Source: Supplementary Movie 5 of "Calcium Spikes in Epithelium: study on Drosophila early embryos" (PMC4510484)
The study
The authors film living Drosophila embryos from about the end of cellularization through gastrulation and germ band elongation, and record cytosolic calcium in the outer epithelium. Some embryos are untreated; others are injected with water, calcium chloride or calcium chelators, or briefly flattened.

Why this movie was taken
The file has no descriptive caption and the text does not cite it, so the exact experiment and any treatment are unsure. It is a single panel showing most of one embryo. Green is a calcium reporter, brighter when calcium rises: either injected calcium green dextran or the genetically encoded sensor GCaMP3 (which one is not stated). Spinning disc confocal, focal plane 2-10 µm below the apical surface, about 21°C. The printed clock runs from -0.75 to 90.03 min, roughly 20 s per distinct frame; many frames appear to be duplicates. What time zero marks is not stated for this file. No scale bar is visible; the view and orientation are not labelled.

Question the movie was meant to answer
Does the calcium signal in the epithelium change over this period, and if so, when and where?

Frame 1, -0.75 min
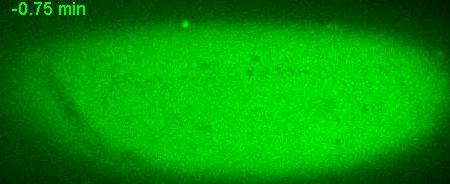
The embryo's outer layer is a single epithelium of roughly 6,000 cells, formed when membranes grow down between the nuclei of the syncytial blastoderm. During gastrulation, apical myosin contraction and adhesion fold this sheet inward, after which cell rearrangement extends the germ band. Resting cells keep cytosolic calcium near 100 nM by pumping it into the ER and out of the cell. Release through IP3 receptors or entry across the plasma membrane raises it, and in other epithelia this can activate myosin and remodel actin. The movie asks whether such rises accompany morphogenesis here; any treatment is unknown.

At this point the reporter glows across nearly the whole epithelium, with no wave front or isolated flashing cell, which suggests a shared baseline. One frame cannot establish that baseline as low, because brightness also depends on reporter amount, and the dimmer ends probably reflect the sheet curving out of focus. An oblique dark line crosses the tissue near one end. It may be an early fold, possibly the cephalic furrow, which would place the embryo at the onset of gastrulation, but with orientation unmarked a gap at the posterior pole remains possible. Small dark spots are probably yolk or lipid inclusions that exclude the reporter. Cell outlines are not resolved.

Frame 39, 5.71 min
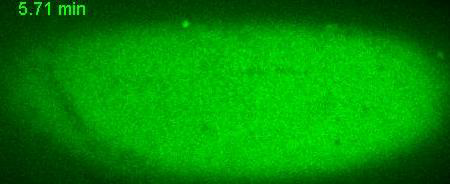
The epithelium holds its calcium steady over these six and a half minutes, with a slight dimming toward the end. No cell or patch flashes and no front crosses the sheet. The frames are about 10 s apart, so only transients shorter than that, or very weak ones, could be missed.

The late dimming, about 4% from roughly 5 min, is shared by most of the tissue, unlike a signal released from one source. A small fall in calcium would dim the reporter, but so would bleaching or a slight focus shift. The dark inclusions also blur or fade, which favours a change in focus or movement of the inclusions over a calcium response.

The oblique dark line stays in place and neither lengthens nor clearly deepens. In other embryos a cephalic furrow usually deepens visibly within several minutes, so this stability modestly weakens the early-furrow reading without excluding it. Two faint rows of dark spots persist along the embryo's long axis, but nothing yet shows the tissue folding there. The sheet therefore gives a fairly quiet reference for later changes.

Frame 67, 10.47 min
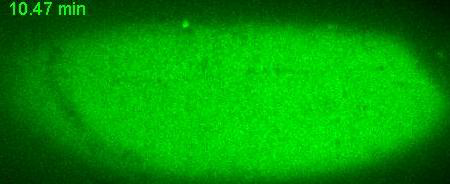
The epithelium begins to change shape at the end opposite the oblique line. One shoulder of its rounded contour flattens from about 7 min and draws inward steadily, leaving a straight, slanted edge by 10.47 min while the opposite flank keeps its curve. In other embryos, the posterior plate flattens and tilts dorsally as its cells constrict apically with myosin. If that is happening here, this end is posterior and the flattened side dorsal. Local retraction from the eggshell could look similar.

Calcium shows no burst at the reshaping edge in frames 10 s apart, so any contraction there proceeds without a detectable local surge. The whole sheet instead brightens by about 3%. That reverses the earlier dimming and argues against bleaching as its sole cause, but a focus shift could explain it as well as a small calcium rise.

The two faint rows of dark spots along the long axis keep their places, which favours inclusions over early furrowing. Fine dark marks across the dorsal side, roughly two fifths of the way from the oblique-line end, are new and could be the first sign of folding there.

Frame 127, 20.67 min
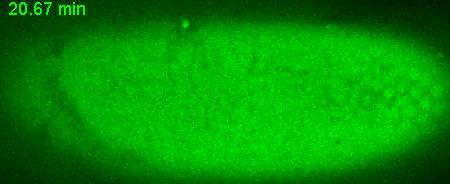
The posterior tissue now appears to move over the dorsal side toward the head, as expected when the midgut plate invaginates and the germ band begins to extend. From 12 min the slanted edge becomes a step that travels forward, while epithelium rounds out the contour behind it; by 20.67 min the step is gone. This directed travel argues against simple retraction from the eggshell. In other embryos, myosin-driven cell intercalation and pull from the invaginating midgut power this movement.

The oblique line broadens and lobed tissue appears beyond it, so the cephalic furrow reading is now stronger than my earlier doubt allowed. Faint transverse lines on the dorsal flank could be dorsal folds.

The sheet dims slightly overall, with no calcium wave accompanying the movement. From about 20 min a cluster of bright, rounded cells emerges near the posterior end and is clear by 20.67 min. They are probably rounding for mitosis, known to begin in domains around this stage, though locally raised calcium or a focus change remains possible.

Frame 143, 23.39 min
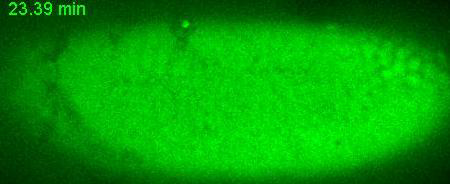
The germ band probably keeps extending around the posterior pole, carrying the bright, rounded cells as a group. Between 20.67 and 23.39 min the cluster shifts steadily from the posterior flank to the dorsal shoulder and slightly headward, while smoother tissue takes its former place. In other embryos, cell intercalation in the germ band and pull from the midgut drive this flow.

Several bright cells, with darker gaps between them, persist across successive samples, so they are not single-frame calcium flashes. They still fit a mitotic domain, where cells round up and nuclear envelope breakdown could let reporter fill the cell. Sustained calcium elevation remains possible; no splitting into daughters is resolved.

The dorsal epithelium ahead of them is probably folding. Two notches deepen behind the presumed cephalic furrow, strengthening the dorsal-fold reading. In other embryos, such folds begin when adherens junctions shift basally. No calcium wave accompanies either movement, and the sheet's slight late brightening is too small to interpret.

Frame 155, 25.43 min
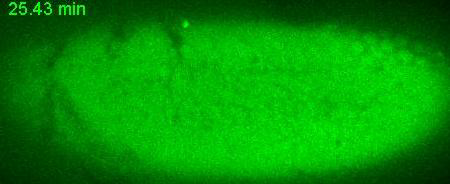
The dorsal epithelium is now clearly folding: the posterior of the two notches lengthens steadily from a shallow dip into a narrow cleft reaching down the flank, and the tissue between the notches bulges into a rounded lobe. This firms up the dorsal-fold reading. The cleft's mouth also shifts headward past a bright speck that stays put, probably lying outside the moving sheet, so the cleft ends up slanted. The extending germ band may be pushing dorsal tissue forward against the fold; in other embryos, basally shifted junctions start such folds and neighbouring tissue movements can deepen them.

The bright posterior cells keep riding over the dorsal shoulder and now line its edge, standing out less from their neighbours. They could be leaving mitosis, but turning out of the focal plane would fade them too, and no daughter pairs are resolved.

Neither the fold's lips nor the rest of the sheet shows a calcium burst or wave, so the cleft deepens without a surge detectable at this sampling.

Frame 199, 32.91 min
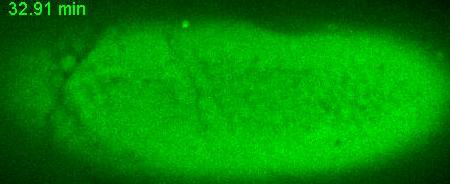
The long cleft now closes into a narrow seam that advances down the flank, its lower end slanting toward the posterior. The fold's walls are probably pressing together as it recruits more lateral cells. The anterior notch sharpens until about 28 min, then fades as the lobe between the folds flattens, so the two folds differ in fate.

The anterior edge draws back from the dim end tissue, and a bright rounded body persists in the widening gap. It is probably a head cell rounding for mitosis, since head mitotic domains start about 20 min after gastrulation begins (PMC12527948), though a shed cell or droplet remains possible. My cephalic furrow reading of the oblique line is less secure: it may be a gap near the pole, and the long cleft, about two fifths of the way along, could be the furrow, although it appeared late.

Behind the cleft, the dorsal surface sinks, most by 29 min, then partly recovers, possibly where germ band meets dorsal epithelium. The bright posterior cells vanish by 28 min, consistent with finished mitosis or loss of focus.

No calcium wave accompanies these changes. Two faint spots do flicker mid-flank, at 27.64-27.81 and 28.83 min, each for no more than about 20 s. The first spans two frames and may be a weak calcium rise; the second is too brief to trust.

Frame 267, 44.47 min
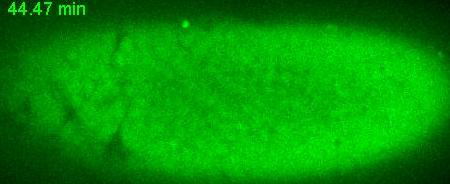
The epithelium now starts firing strong, brief calcium bursts, and not only beside folds. The first lights the dorsolateral flank behind the head at 39.71 min, followed by the ventral flank at 41.07 min and the posterior end at 41.75 min; each shows in a single frame, so lasts about 20 s at most. A fourth, on the posterior lip of a new cleft, is brighter and longer: it is intense from 42.43 to 43.45 min and gone by 44.13 min, tapering into the cleft. Tissue between the sites stays near baseline. Each probably covers one or a few cells, judging from typical embryo size. IP3-triggered release or stretch-activated entry could produce them; local damage could too. The cleft was established by 38.69 min, so the burst on its lip did not start it.

The head meanwhile fills with bright, rounded cells from about 35 min, which separate, crowd the anterior gap and blend in by about 42 min. They are probably head mitotic domains, and the single rounded body seen earlier was one of this group.

The long cleft loses its dark groove by about 35 min but persists as a faint oblique line, so it may be flattening rather than vanishing. The new cleft forms nearer the head from about 36 min and opens into a ventral notch. The dorsal dip shifts headward and fills by 40.56 min, consistent with continuing germ band extension.

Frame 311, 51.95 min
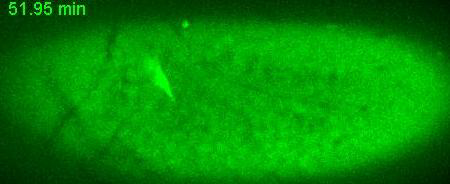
Calcium bursts become more frequent and appear in widely separated tissue, at least seven in these seven and a half minutes. Small patches light the posterior flank at 44.64 min and the posterior dorsal side at 46.00 min, each for one frame; the head cleft and its margins fire at 47.36, 47.53-47.87 and 50.08-50.25 min, so the head takes part too. At 51.10 min two adjoining rounded patches light together on the ventral side and are nearly gone 10 s later. Neighbouring cells can thus rise together, perhaps through gap junctions.

One event differs: a slender patch on the dorsal flank behind the head cleft begins as a faint spot at 50.76 min, is intense within 10 s and is still lit at 51.95 min. It tapers to a sharp tip, parallel to the oblique seam just behind it. That seam is probably the line left by the long cleft, now stretched toward the posterior; it is clearest around 46-48 min, then fades. In other embryos, cells spanning the dorsal folds become the amnioserosa and elongate into aligned spindles (PMC11234378), so one such cell could fill this outline. IP3-triggered release, stretch-activated entry or damage remain candidates.

The ventral notch softens and partly fills. Small brighter spots mottle the ventral flank from about 45 min, possibly cells rounding for mitosis.

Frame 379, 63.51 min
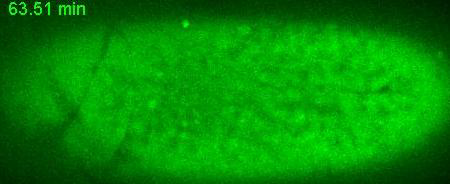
Calcium bursts now recur across the whole epithelium, at least thirteen in under twelve minutes, with no travelling wave. The slender dorsal burst fades by 53.14 min, having lasted just over two minutes. A similar but dimmer patch, pointing the same way, lights near its former site from about 59.3 to 60.8 min. The same tissue may have fired again, or an aligned neighbour did; either makes a single fatal injury less likely.

Most others last 10-30 s. They light the head ahead of the cleft (52.63 min), the dorsal margin far to the posterior (56.37), the ventral flank (60.45), the lobe behind the ventral notch (60.62), the posterior lateral tissue (61.47-61.81), the dorsal margin again (62.49-62.83), the mid-flank (62.83-63.17) and the posterior pole (63.00-63.34). Bursting is therefore confined neither to fold lips nor to one germ-layer region. A ragged patch behind the head cleft at 53.48 min differs, its outline broken by unlit gaps, as if several cells or a deeper layer rose together. Brief IP3-driven release is plausible for all, though mechanical triggering remains possible.

The dorsal head cleft joins the ventral notch by about 56 min, and a second ventral seam outlines a lobe behind it, perhaps a developing gnathal segment. Posteriorly, lengthwise dark streaks sharpen, probably tissue margins or shallow grooves, while growing mottling could reflect mitoses or delaminating neuroblasts.

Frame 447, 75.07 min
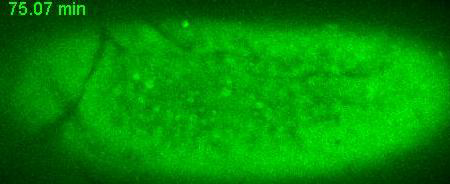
The epithelium keeps firing scattered calcium bursts, at least sixteen in this interval. The mid-lateral tissue lights first, at 64.36 min, decays over about two minutes, then flares again at the same place, larger and more tapered, at 66.57 min, so the same cells can fire repeatedly. A large polygonal patch lights the ventral flank at 65.21 min and shrinks within 10 s to a small core that lingers until about 66.7 min; its size suggests several coupled cells clearing calcium at different rates. These two start almost a minute apart with tissue between them near baseline, so a travelling wave is unlikely. Briefer bursts follow at the head cleft's anterior lip (67.76), the ventral margin (68.95-69.29 and 70.31-70.65), the ventral tissue behind the cleft (69.63), the head (about 72), the posterior flank (74.22-74.56) and the dorsal side behind the cleft (74.56-75.07). The trigger remains unknown.

Smaller rounded cells behind the head cleft behave differently. One holds its place from 67.42 min for nearly eight minutes while others accumulate, favouring mitotic rounding or neuroblasts over brief bursts. A ragged brightening flashes among them at 74.39-74.56 min.

The posterior groove sharpens around 69 min, drifts dorsally, then fragments, perhaps as the strip between the germ band's two limbs shifts. The head cleft reaches the ventral edge, and a dorsal oblique seam deepens behind it, possibly the germ band's anterior margin. The second ventral seam fades by about 71 min, weakening my gnathal-segment reading.

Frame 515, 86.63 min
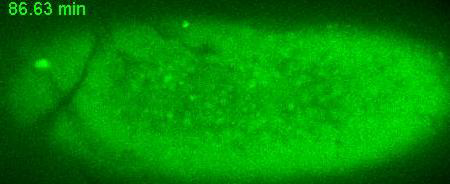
The epithelium keeps firing brief calcium bursts from the posterior end to the head, at least fourteen here. Two neighbouring patches light near the posterior end at 75.24 min. From 81.87 to 82.72 min a small patch glows there again, while the head cleft's anterior lip flashes at 82.04 min and a curved, sharp-edged patch lights the posterior ventrolateral tissue at 82.55-82.89 min. Tissue between these sites stays near baseline, so they were probably independent. The head fires twice more, at 85.78-86.12 and 86.63 min.

One burst does spread: a rounded patch on the dorsal side lights at 83.06 min and an adjoining one joins it within 10 s, then the second goes dark first. Calcium or IP3 passing through gap junctions could carry the signal that far and no farther.

A different event lasts from 78.30 to 79.15 min: a wide, ragged brightening among the rounded cells behind the head cleft, with dark cell-sized gaps inside it. It starts abruptly, so it is probably a calcium rise shared by several cells, perhaps in a deeper layer.

The posterior groove fades by about 83 min, perhaps as the tissue flattens or leaves focus. The dorsal oblique seam ends in a dark pit from about 82 min, perhaps where it folds inward at the presumed germ-band margin; the spreading burst lies just behind this pit. Rounded cells persist across the flank, still favouring mitoses or neuroblasts.

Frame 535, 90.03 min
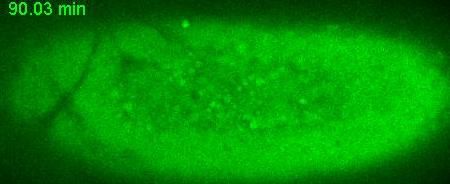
The head tissue returns its calcium to baseline quickly: the burst ahead of the cleft is gone by 86.80 min, within about 10 s. That decay is fast enough for ER and plasma-membrane pumps to be clearing a brief pulse, and it argues against lasting cell damage. The epithelium fires at least four more times. Two patches light at 87.99 min, one on the posterior flank and one at the ventral margin, each for a single frame. A slender patch ventrally behind the cleft lights at 88.50-88.67 min, goes dark at 88.84 and fires again at 89.01 min, so the same tissue can repeat within about 20-30 s. A weaker one lights near the posterior end at 88.84 min. None appears from 89.2 to 90.03 min.

The rounded cells on the flank become more distinct and numerous. One in the posterior flank and another near the ventral edge of their field persist for minutes, and more appear close behind the head cleft by 90.03 min. Such persistence still favours mitotic rounding or neuroblasts over calcium pulses, although a focus shift may sharpen them and no division is resolved.

The dorsal pit fades while its seam remains, so my infolding reading of it is weaker. A separate hollow darkens behind the head cleft, perhaps a new groove.

Overall, calcium stays fairly even through early folding, then fires scattered local bursts from 39.71 min, with no long-range wave seen; their trigger remains unknown.

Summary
The *Drosophila* epithelium folds and rearranges as a continuous sheet, while its cells keep cytosolic calcium low by pumping it into the ER and out of the cell. From -0.75 to about 7 min the tissue barely changed. The presumed posterior end then flattened, and its tissue moved over the dorsal side by 20.67 min, as expected for midgut invagination and germ band extension. Bright, rounded posterior cells, probably mitotic, travelled with it until about 25 min. Dorsal folds deepened between 23 and 33 min; the longest lost its dark groove by about 35 min but left an oblique line until about 48 min. Rounded cells, probably mitotic, filled the head from about 35 to 42 min. A head cleft was established by 38.69 min and persisted to 90.03 min.

Reporter brightness drifted down slowly, by about a sixth in all. From 39.71 min, small patches fired strong, brief calcium bursts in the dorsal, lateral, ventral, posterior and head epithelium. Rounded cells accumulated on the flank by 90.03 min. Known actomyosin contraction and cell intercalation probably drove the movements, but neither was imaged.

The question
Yes, the signal changes, as local bursts in the second half of the movie. At 10 s per frame, at least 58 strong bursts occur, none before 39.71 min: one at 39.71, then 7 from 40 to 50 min, 10 from 50 to 60, 16 from 60 to 70, 11 from 70 to 80 and 13 from 80 to 90. One or two much weaker flickers at 27.6-28.8 min may be forerunners. Sites are scattered over the whole visible sheet, including the head from about 47 min. About 42 of the 58 are seen in only one or two frames; a few last one to two minutes. The answer is partial: timing and place are clear, but bursts reach the top of the display range, so their heights are unknown, small baseline shifts cannot be separated from focus or bleaching, and unknown treatment means spontaneous and induced bursts cannot be told apart. In another file of the study, single-cell flashes are common in the panel marked 100 mM and absent at 0 mM.

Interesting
First, the long dorsal cleft deepened from 23 to 33 min without a strong burst, although frames were 10 s apart, so a large local surge may be unnecessary for folding. Confidence is moderate to high for strong bursts and low for weak ones. A ratiometric sensor and a myosin marker, plus local calcium uncaging or chelation, would test this.

Second, the bursts have sharp edges and usually leave neighbouring tissue near baseline, but some pair up: at 51.10 min two adjoining patches lit together, and at 83.06 min a second joined the first within 10 s. This suggests small coupled groups rather than long-range waves. In cultured fly wing discs, by contrast, calcium waves cross thousands of cells through gap junctions (PMC5317010). A membrane marker would count the cells, while blocking gap junctions, IP3 receptors or stretch-activated channels could separate the mechanisms.

Third, some sites fire repeatedly (mid-lateral at 64.36 and 66.57 min; ventral behind the head cleft at 88.50 and 89.01 min), which fits recovering cells better than damaged ones. Rounded flank cells instead stay bright for minutes and may be mitotic cells or delaminating neuroblasts, with brightness reflecting shape or reporter distribution. Confidence in that reading is low to moderate, because no division is resolved. Histone and neuroblast markers, with a calcium-insensitive reference dye, would distinguish these.

